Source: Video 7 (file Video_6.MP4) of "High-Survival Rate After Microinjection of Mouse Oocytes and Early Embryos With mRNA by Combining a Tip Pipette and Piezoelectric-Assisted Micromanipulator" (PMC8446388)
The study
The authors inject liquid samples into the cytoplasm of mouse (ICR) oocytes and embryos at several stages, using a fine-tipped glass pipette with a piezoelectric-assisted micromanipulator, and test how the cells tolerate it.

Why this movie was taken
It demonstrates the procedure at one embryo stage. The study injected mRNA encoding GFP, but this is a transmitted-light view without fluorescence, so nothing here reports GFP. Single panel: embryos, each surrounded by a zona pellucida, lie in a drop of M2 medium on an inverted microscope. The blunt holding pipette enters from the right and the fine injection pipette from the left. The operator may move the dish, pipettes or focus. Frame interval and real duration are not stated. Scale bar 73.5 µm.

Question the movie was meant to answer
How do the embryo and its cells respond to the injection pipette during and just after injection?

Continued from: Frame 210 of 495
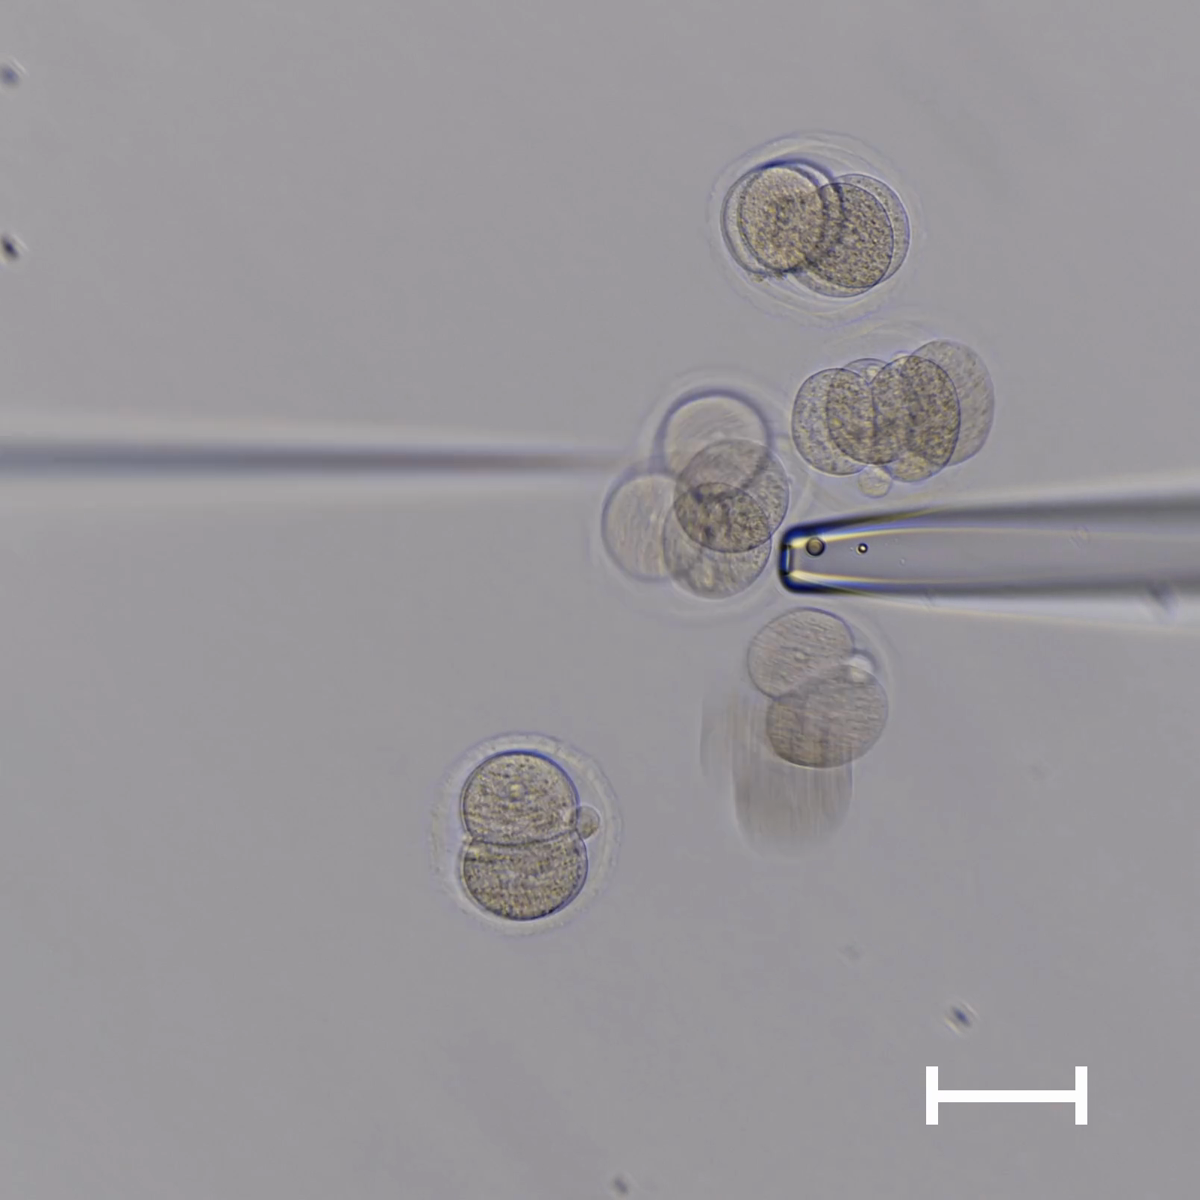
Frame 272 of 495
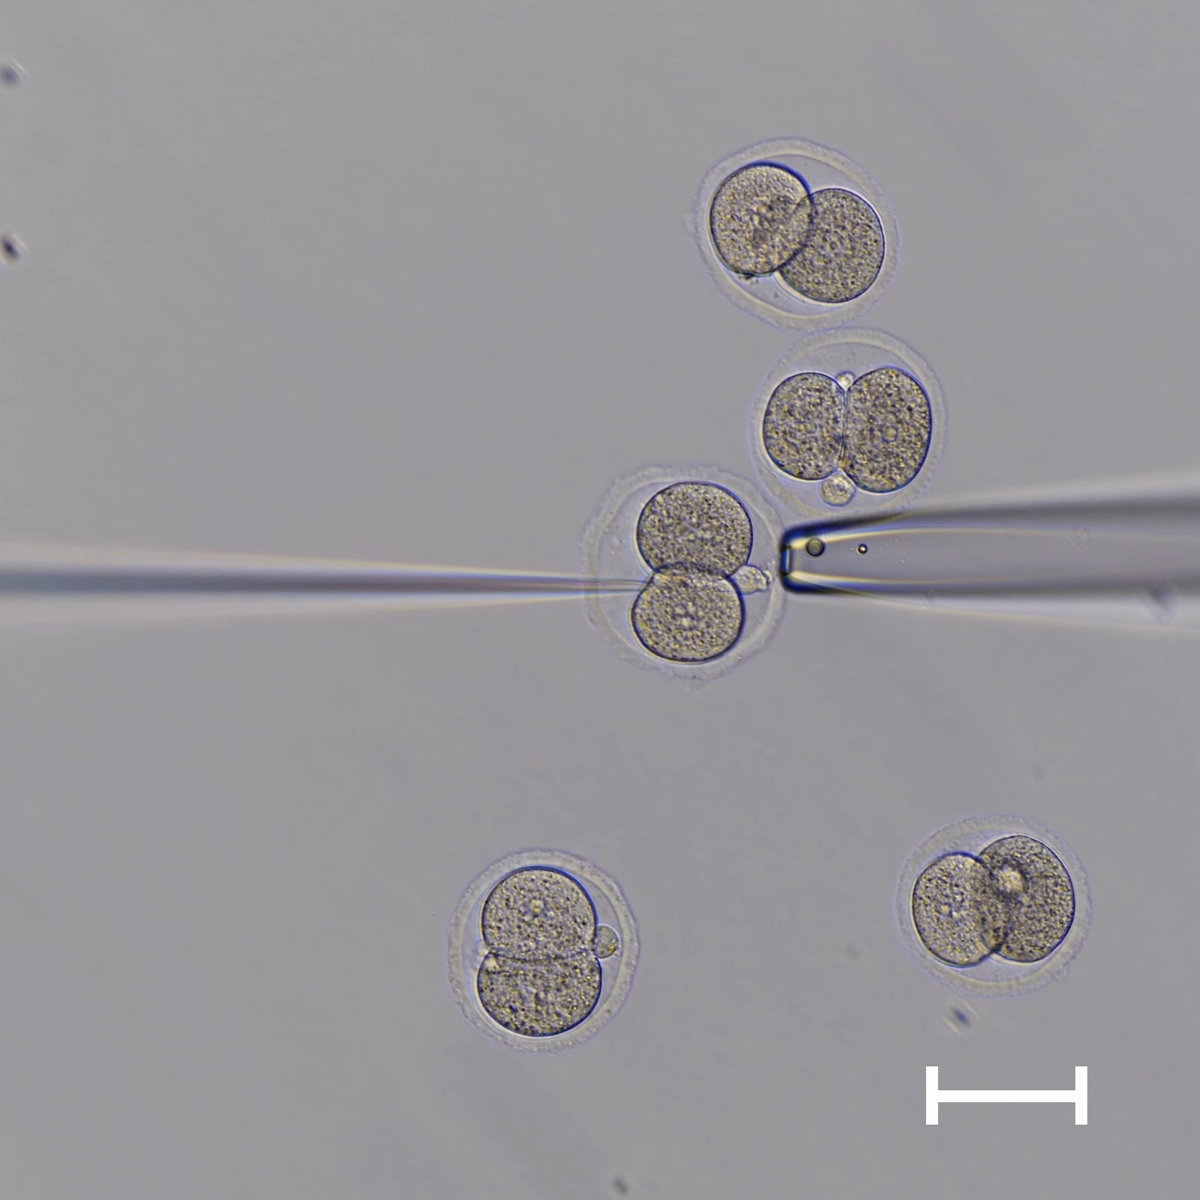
The third embryo is now under load, with the needle bearing on its furrow. After briefly leaving the holding pipette and returning, it settles with its blastomeres stood apart and its probable polar body facing the holder, then stays still until the tip reaches the zona. As the tip crosses the coat in projection, both cells shift about 7 µm away from the nearest neighbour. The lower one also moves about 8 µm toward the holder, so the pair tilts and its contact blurs near the tip. The zona on the lower cell's side moves almost as far, about 6–7 µm, so much of this is the embryo turning and sliding as one body on the holder; the motion alone does not show a direct push on the cells. The tip overlaps the lower cell's edge, but without an inward pocket or bolus, entry is unproven.

The second embryo, swept about 130 µm away, is sharp again, with two granular, unswollen cells. This confirms blending caused its earlier paleness and argues against rapid lysis, as does the still-intact first embryo. The third embryo's two cells confirm that no second cleavage occurred.

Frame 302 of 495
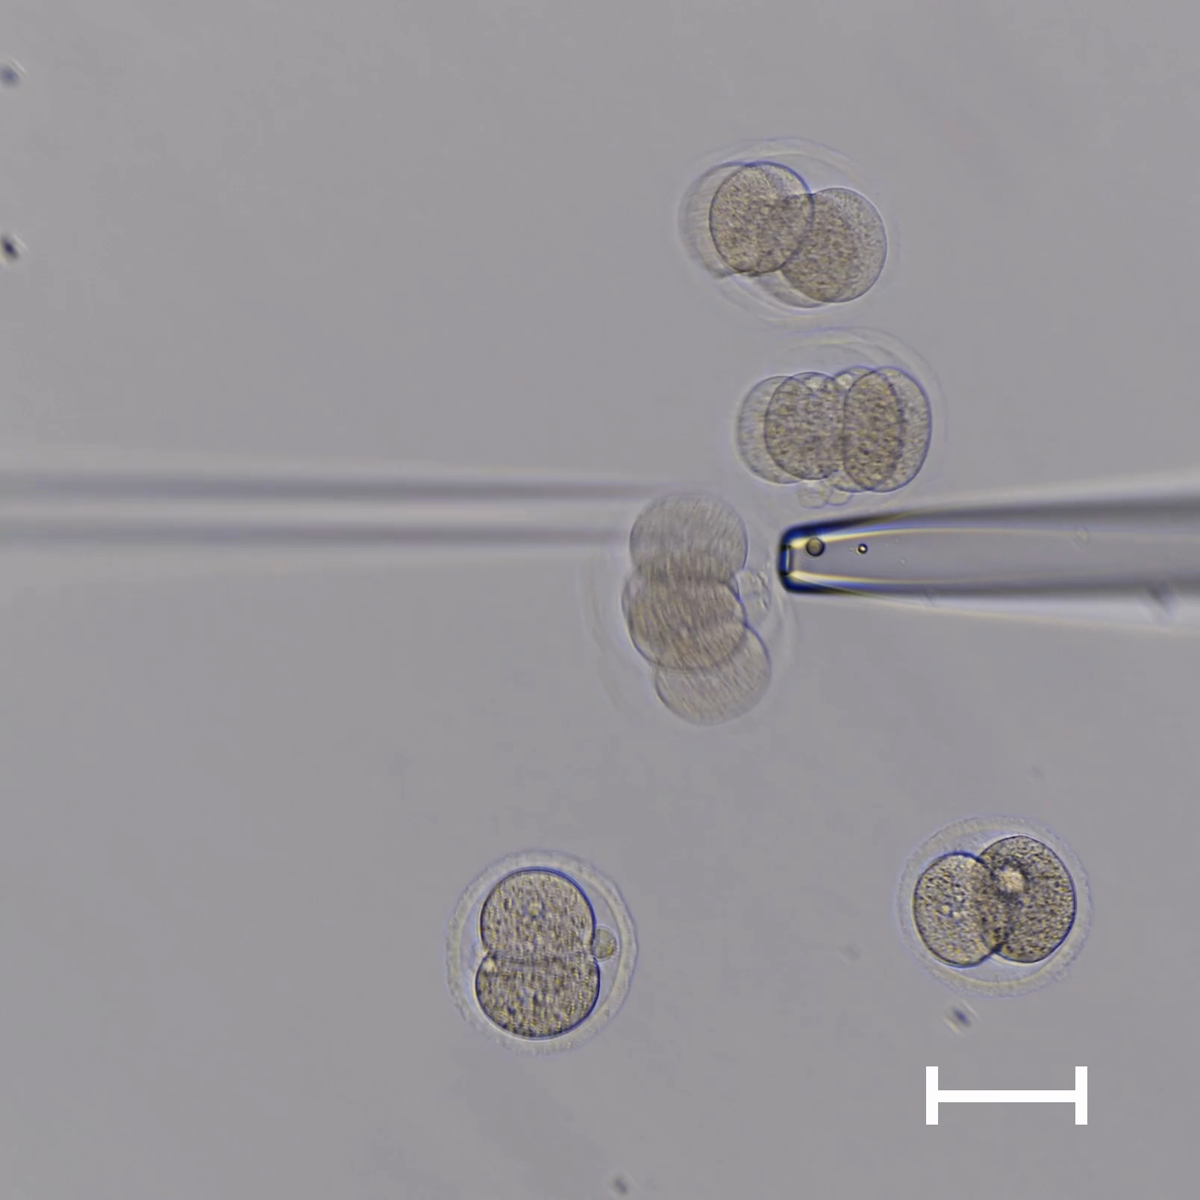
The third embryo yields a little further under sustained load and then recovers, like the first two. While the needle dwells at the furrow, the lower blastomere slides about 3 µm more toward the holder and the pair sinks roughly 3 µm. It then holds still, as if the push were balanced by the coat, the cell cortex and the contact with its sister. Once the tip leaves, both cells recoil about 5–7 µm toward the nearest neighbour and the lower one moves about 5 µm back from the holder. The zona beneath the lower cell comes back with them, at least 3–4 µm each way, so coat and cells share the recovery. Pale spots near the lower cell's centre are crisper afterwards; at least one was visible before loading, so a change of focus or a slight roll probably explains them better than delivered fluid. Both cells stay granular and joined, without clear swelling or leakage. With no visible bolus, rapid resealing and no breach both remain possible.

The embryo is now swept some 30 µm off the holder toward the two already-handled embryos. Its three overlapping outlines are blended moments of one moving pair. The two untouched neighbours also shift, while the handled embryos, still intact, barely move, so local flow or needle contact fits better than dish motion.

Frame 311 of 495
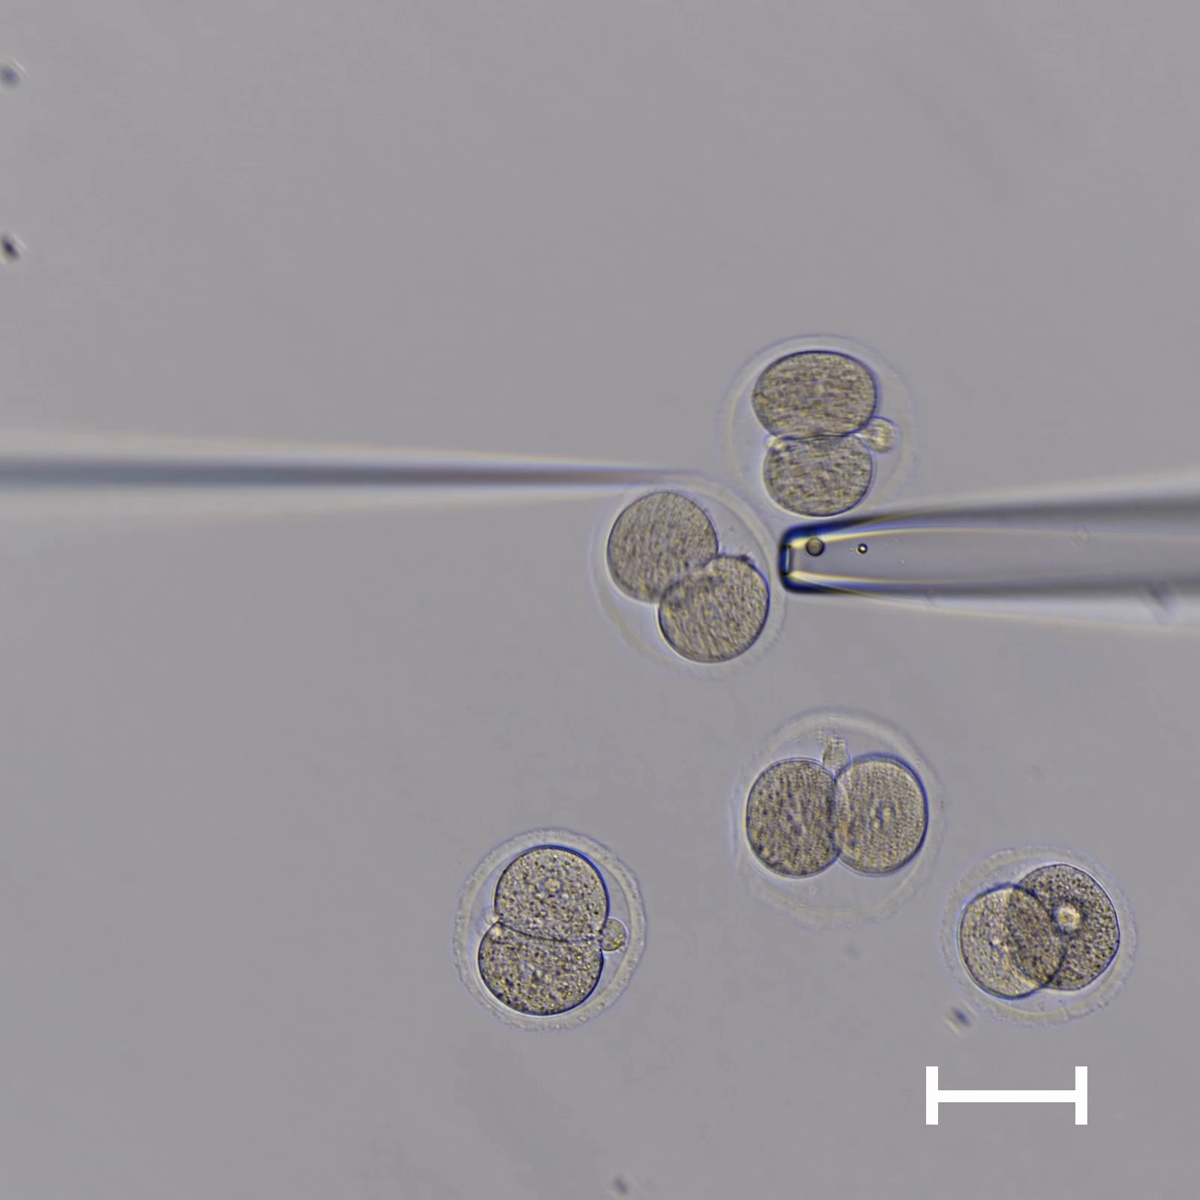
The third embryo comes through its handling intact so far. The needle sweeps it about 125 µm from the holder, then it settles with both blastomeres round, granular and joined, and its polar-body material at the furrow. The clear view confirms that its extra outlines were blended motion. It shows no swelling, leakage or collapse, so either resealing succeeded or the membrane was never breached; slow damage remains possible. The two earlier embryos are carried a little and also remain intact.

The fourth candidate is the farther of the two untouched embryos. It drifts slowly until the needle drops behind it, then travels about 140 µm to the holder within a few frames, its cells still paired. The small rough body in its furrow is probably polar-body material. The nearer embryo is bypassed and rolls nearly a quarter turn, its blastomeres and polar-body material turning together, as expected for passive rolling in flow. The needle overlaps the new candidate's coat edge in projection, but without a dent or cell displacement, penetration is not evident.

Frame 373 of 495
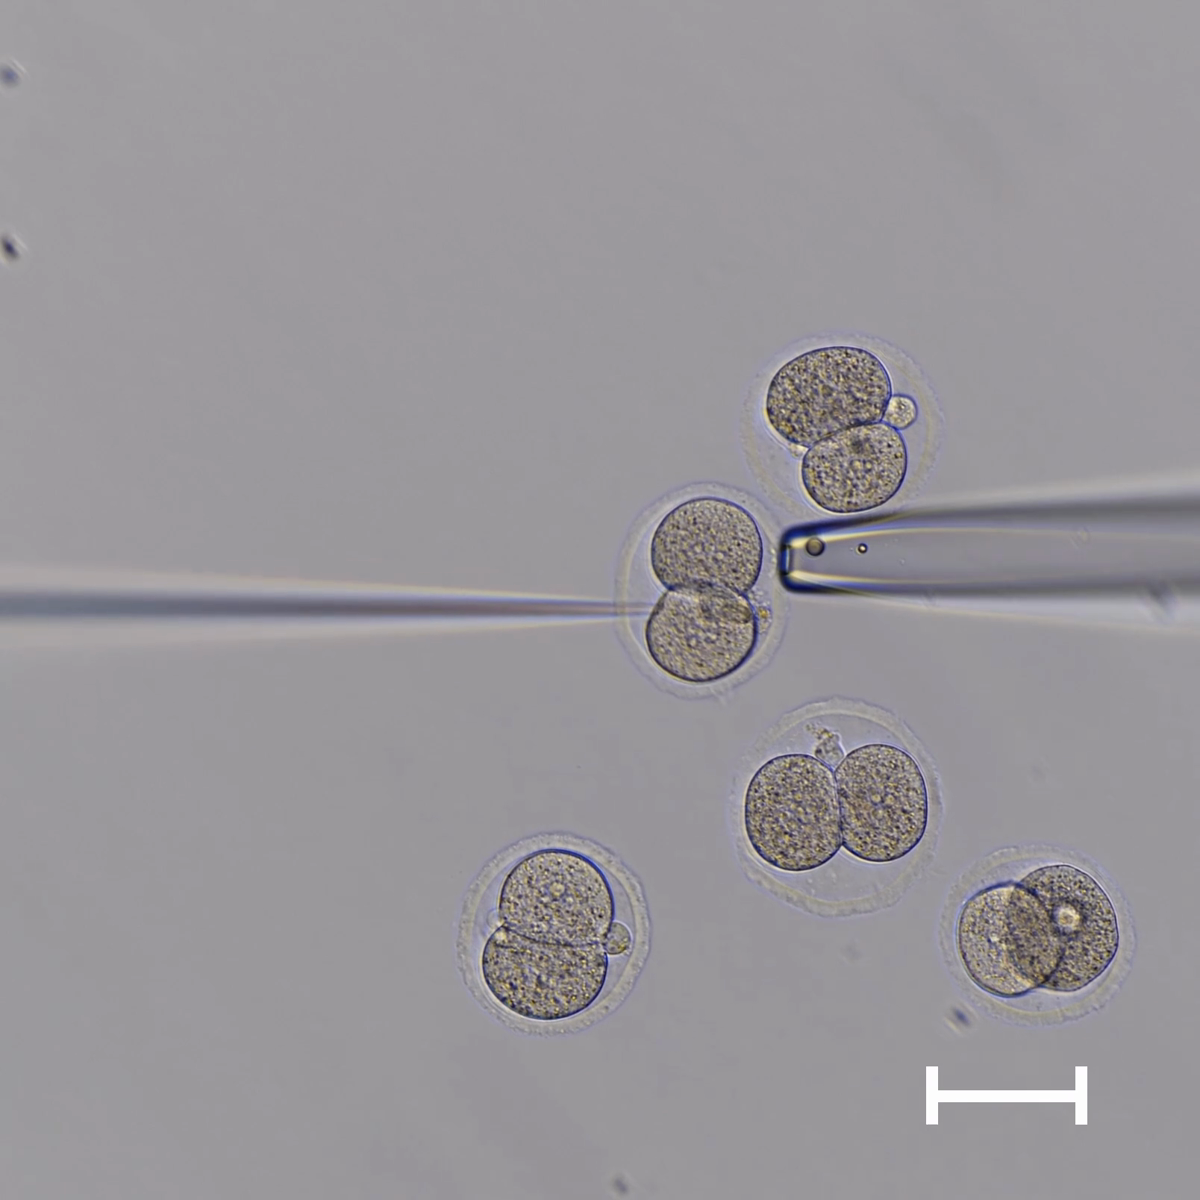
The fourth embryo is now loaded near its furrow, and its lower blastomere yields most. Earlier in the interval the pair rolled by roughly 45° until the cells lay one above the other beside the holding pipette, with the rough polar-body material turned toward the holder. Cells and polar-body material turn together, as in the earlier passive rolls. The embryo then stays nearly still while the needle waits at the coat. Only in the final step does the tip cross the zona in projection and reach the lower cell's edge. That cell shifts roughly 6 µm toward the holder and about 6 µm away from the fifth embryo, and the coat beneath it moves by a similar amount, while the upper cell hardly moves toward the holder, so the pair tilts. The lower cell's round edge flattens into a short facet at the tip, which shows that the needle is pressing on its membrane and cortex. A facet is yielding rather than entry, and no bolus is visible, so entry remains unproven.

The third embryo settles with a crisp, flat contact and no swelling or leakage, so rapid lysis becomes less likely. The two earlier embryos are also intact. The unhandled fifth embryo rolls slightly as the needle moves, probably carried by flow.

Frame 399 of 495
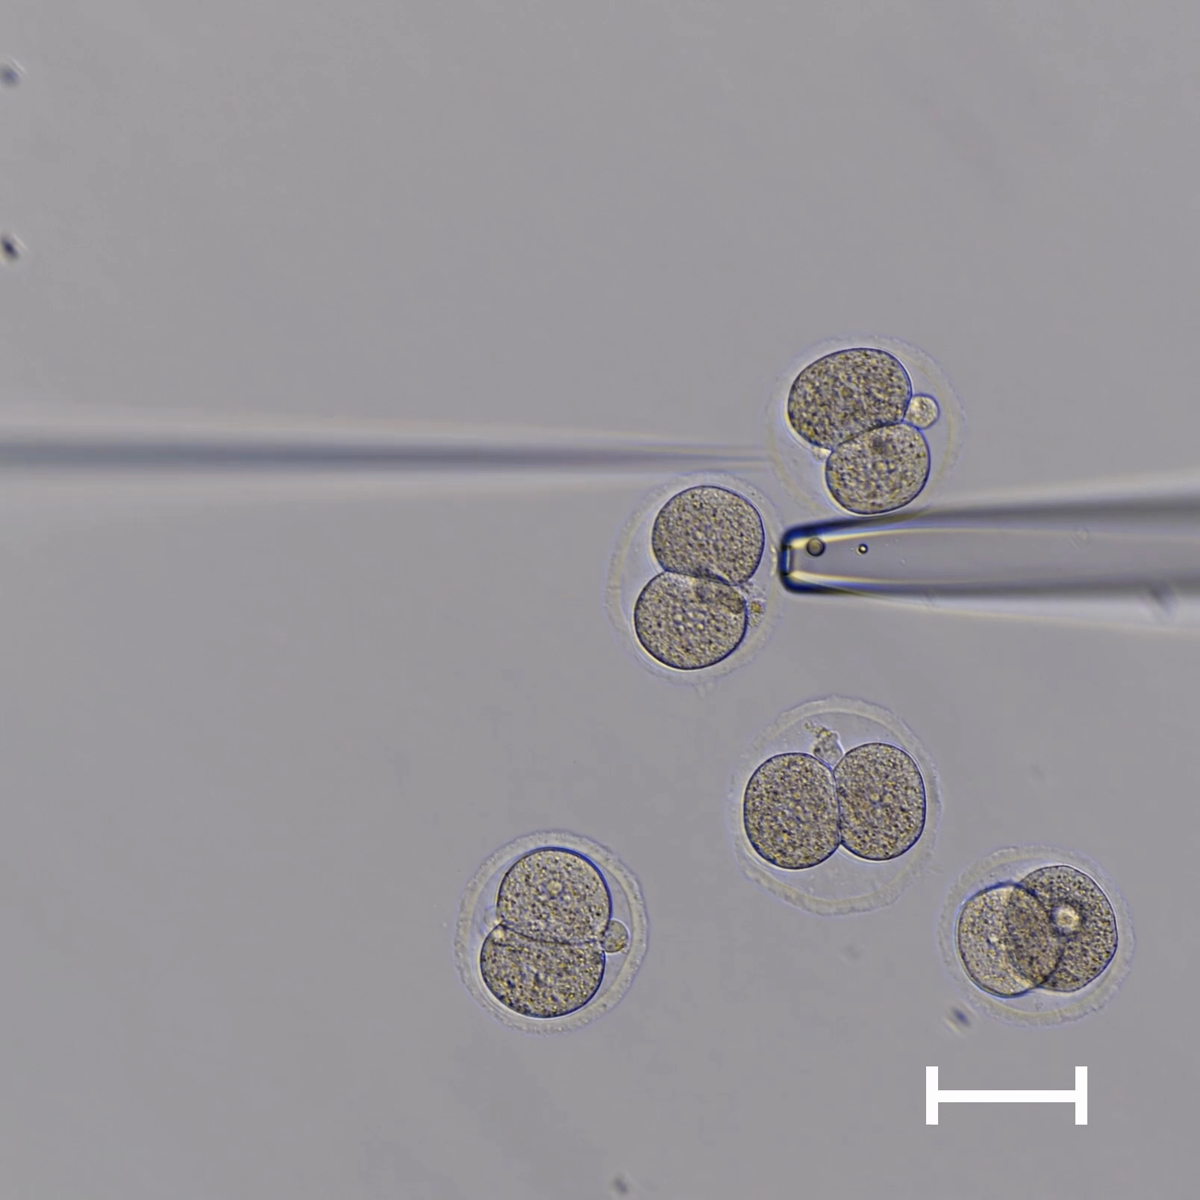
The fourth embryo's lower blastomere dents under sustained load, then rounds up as the needle leaves. While the tip dwells beside the furrow, the facet on that cell's edge deepens into a small inward dent with a dark lens-shaped border, the clearest membrane deformation so far. A cell edge that stays bent around the tip is probably not yet pierced there, although a pierced cortex can also stay indented. The pair sinks only about 1–2 µm more and then holds still, suggesting that the coat and cell cortex balance the push. Withdrawal is fast, and the dent and displacement are gone by the time the tip is clear: the lower blastomere returns about 5 µm away from the holder, and the whole embryo shifts about 6 µm toward the fifth. The zona moves nearly as far as the cells, so part of this is the embryo repositioning.

The lower cell keeps its size and a smooth, closed outline, with no leakage. The cluster of pale spots near its centre was already there before contact, so it is not delivered fluid. Probably the spots are nucleolus precursor bodies, compact spheres known from mouse zygotes and early two-cell nuclei (PMC11065130). Resealing and no breach remain equally open.

The fifth embryo slides about 11 µm without turning as the needle arrives beside its coat, probably pushed by flow or touch. The three earlier embryos remain intact.

